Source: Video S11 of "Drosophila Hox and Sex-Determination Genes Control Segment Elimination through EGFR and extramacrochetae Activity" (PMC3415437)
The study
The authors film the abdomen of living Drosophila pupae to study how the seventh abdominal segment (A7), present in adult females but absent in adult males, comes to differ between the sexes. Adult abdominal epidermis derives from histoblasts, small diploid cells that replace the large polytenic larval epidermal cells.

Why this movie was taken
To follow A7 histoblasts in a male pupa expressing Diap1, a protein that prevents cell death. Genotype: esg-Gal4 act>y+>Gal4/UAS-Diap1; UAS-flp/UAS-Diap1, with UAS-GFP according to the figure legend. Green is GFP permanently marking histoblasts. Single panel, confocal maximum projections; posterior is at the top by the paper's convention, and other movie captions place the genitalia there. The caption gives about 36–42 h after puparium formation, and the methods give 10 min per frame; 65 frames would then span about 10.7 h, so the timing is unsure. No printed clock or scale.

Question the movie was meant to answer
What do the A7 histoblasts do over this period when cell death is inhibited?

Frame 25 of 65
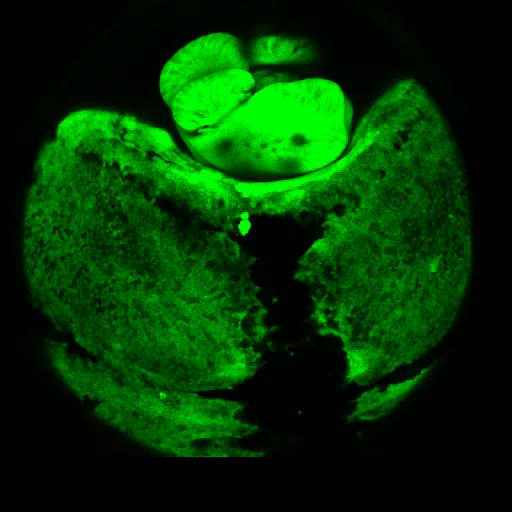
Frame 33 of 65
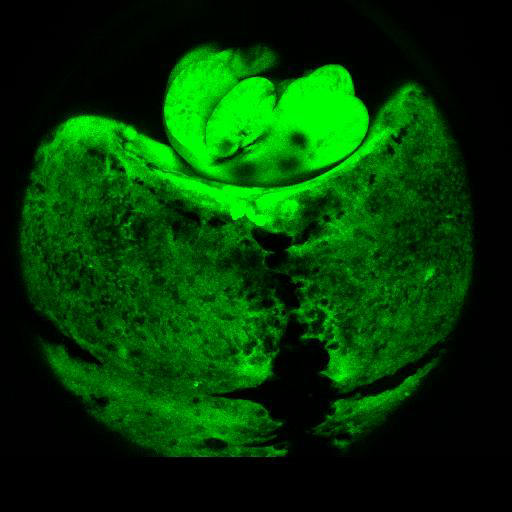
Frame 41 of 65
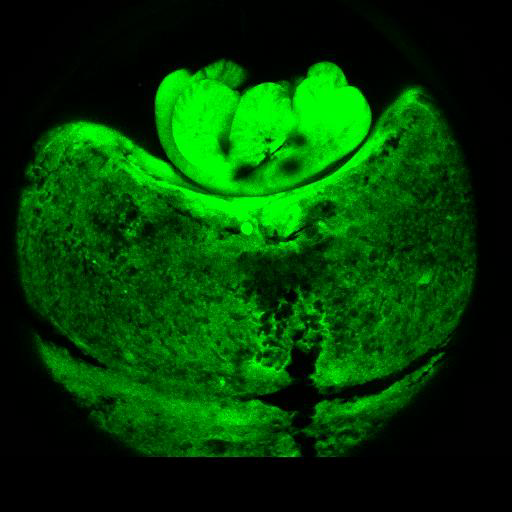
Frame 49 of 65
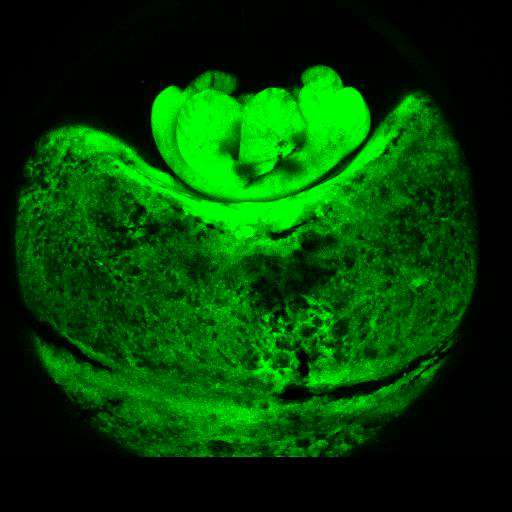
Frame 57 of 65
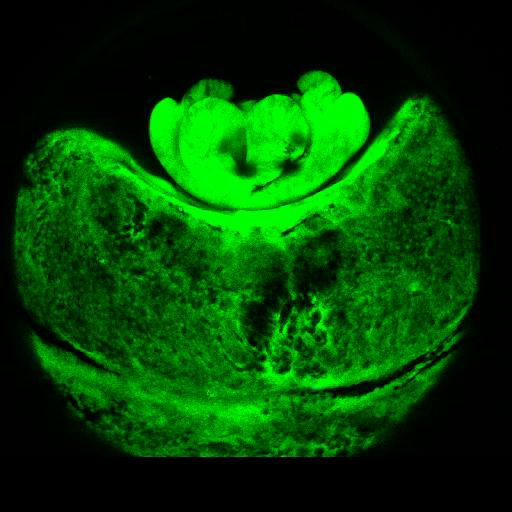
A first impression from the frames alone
A7 tissue becomes much brighter as it shrinks, as if cells pile up instead of disappearing. Seen: early A7 sheets are about as dim as A6, while the midline bridge brightens from about frame 22 and is near saturation by frames 39–57, although A6 does not brighten in parallel. Inference: more labelled material lies under each area, through crowding, taller cells, folding or several layers. One specific possibility is that delaminated A7 cells protected by Diap1 are not cleared and accumulate below the sheet. Influx of bright A8 or genital-disc cells is an alternative.

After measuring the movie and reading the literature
Death-protected cells pile up under a vanishing segment
In one male fly pupa whose doomed abdominal cells are kept from dying, the tissue beside the genitalia becomes about three times brighter than the neighbouring segment and stays so, which fits the authors' own cross-sections showing surviving cells heaped under the skin.

The movie alone cannot show layers or cell origin: it is a clipped maximum projection of one pupa, with no nuclei, and no second Diap1 movie exists.

Male flies lose their seventh abdominal segment: its histoblasts leave the surface sheet and are cleared from below. Here they carry Diap1, which blocks death. The first reader saw A7 tissue beside the genitalia grow bright as the segment vanishes. That is seen, in 1 of 1 Diap1 pupae. Early A7 is slightly dimmer than A6 (88 versus 116 left, 90 versus 103 right). The midline band rises from 128 at frame 15 to 235 at frame 35 and stays there, near the ceiling, while A6 falls from 116 to 71 on the left. Relative to lateral A6 it goes from about 1.3-1.5 to 3.2-3.4 and ends at 2.8-2.9. The rise starts by frames 15-20, earlier than stated. It is not confined to the bridge: the right margin and both shoulders brighten as well.

Controls brighten too, which narrows the claim. In Video S4 the band reaches 1.2-1.6 times A6, depending on the reference, then drops to 0.5-0.7. In the Video S10 section the centre thickens from 51 to 96 pixels and returns to 50; its brightness excess over the lateral band rises and disappears, although absolute brightness stays up. So a pile seems a normal, passing step, and its persistence is what fits Diap1. With one Diap1 pupa, one control per view and unequal gain, that comparison is suggestive only.

The source paper supplies the direct view. Figure 3H and I, sections of Diap1 males, show bulges beneath A7 at 38 h and a midline plug at 48 h; controls in 3F and G show a thin layer gone by 48 h. The text says elimination takes longer and more histoblasts remain under the epithelium. Figure 2D reports bulges in control males. Figure 3E shows this movie's bright tissue without comment. That the plug and the bright zone are one structure is my inference.

Rivals remain as contributors. A bright patch slides along the genital margin into the midline at frames 20-30 and saturated rounded bodies join there, so terminal cells may be mixed in. The sheet may also be compacted or seen edge-on at the cleft.

Verdict: a real signal. The proposed cause, protected A7 cells accumulating below the sheet, is supported mainly by the paper's own published sections and is its result, not a new one. Only the brightness measurement is added. Low interest.

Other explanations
1) Bright genital-disc or wedge tissue entering or overlapping: about 35% as contributor, 12% as main cause. For: saturated wedge at the left margin in frame 1 and a patch moving along the margin into the midline. Against: sections place bulges under A7 (Fig 3H, I); the right margin also brightens. No lineage mark separates them: untested. 2) Compaction or an edge-on single layer at the genital cleft: about 40% as contributor, 8% alone. For: controls S4 and S10 also brighten, shoulders brighten too. Against: Fig 3I shows a V-shaped plug, not a layer. 3) Gain, bleaching or focus: about 2%. A6 falls while the band rises; saturation hides the size but does not create it. 4) More GFP per A7 cell: about 3% as main cause; untested in the movie, and it would not produce the sectioned bulges.

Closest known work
PMC3415437 (opened; the source): same genotype, tissue, stage and conclusion, shown in z-sections. What is left over is only the brightness measurement of Video S11. PMC4207640 (opened, passages): P35 in larval epidermal cells blocks their removal and gives dorsal closure defects; the same idea of blocked death delaying clearance, but other cells and no pile under male A7. PMC13615693 and PMC11472926 (search openings only, not opened): timing and clustering of larval epidermal cell death; related tissue, not A7 histoblasts.

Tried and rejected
Fixed-column groove tracking was noisy and replaced by path tracing. A first S10 measure included the genitalia and overstated growth; replaced and then given an internal lateral reference. My first S4 ratio (peak 1.21, a check, ignoring the 1.85 at frame 7) understated the control rise; with midline columns and lateral A6 references the peak is 1.27-1.62, so 'absent in the control' is withdrawn in favour of 'transient in the control'. Gap tracking at x=120, 140, 160 and 200 jumped and was used only at x=180. Total A7 GFP and cell counts were not attempted: clipped projections, no nuclear marker. Searches found nothing closer.

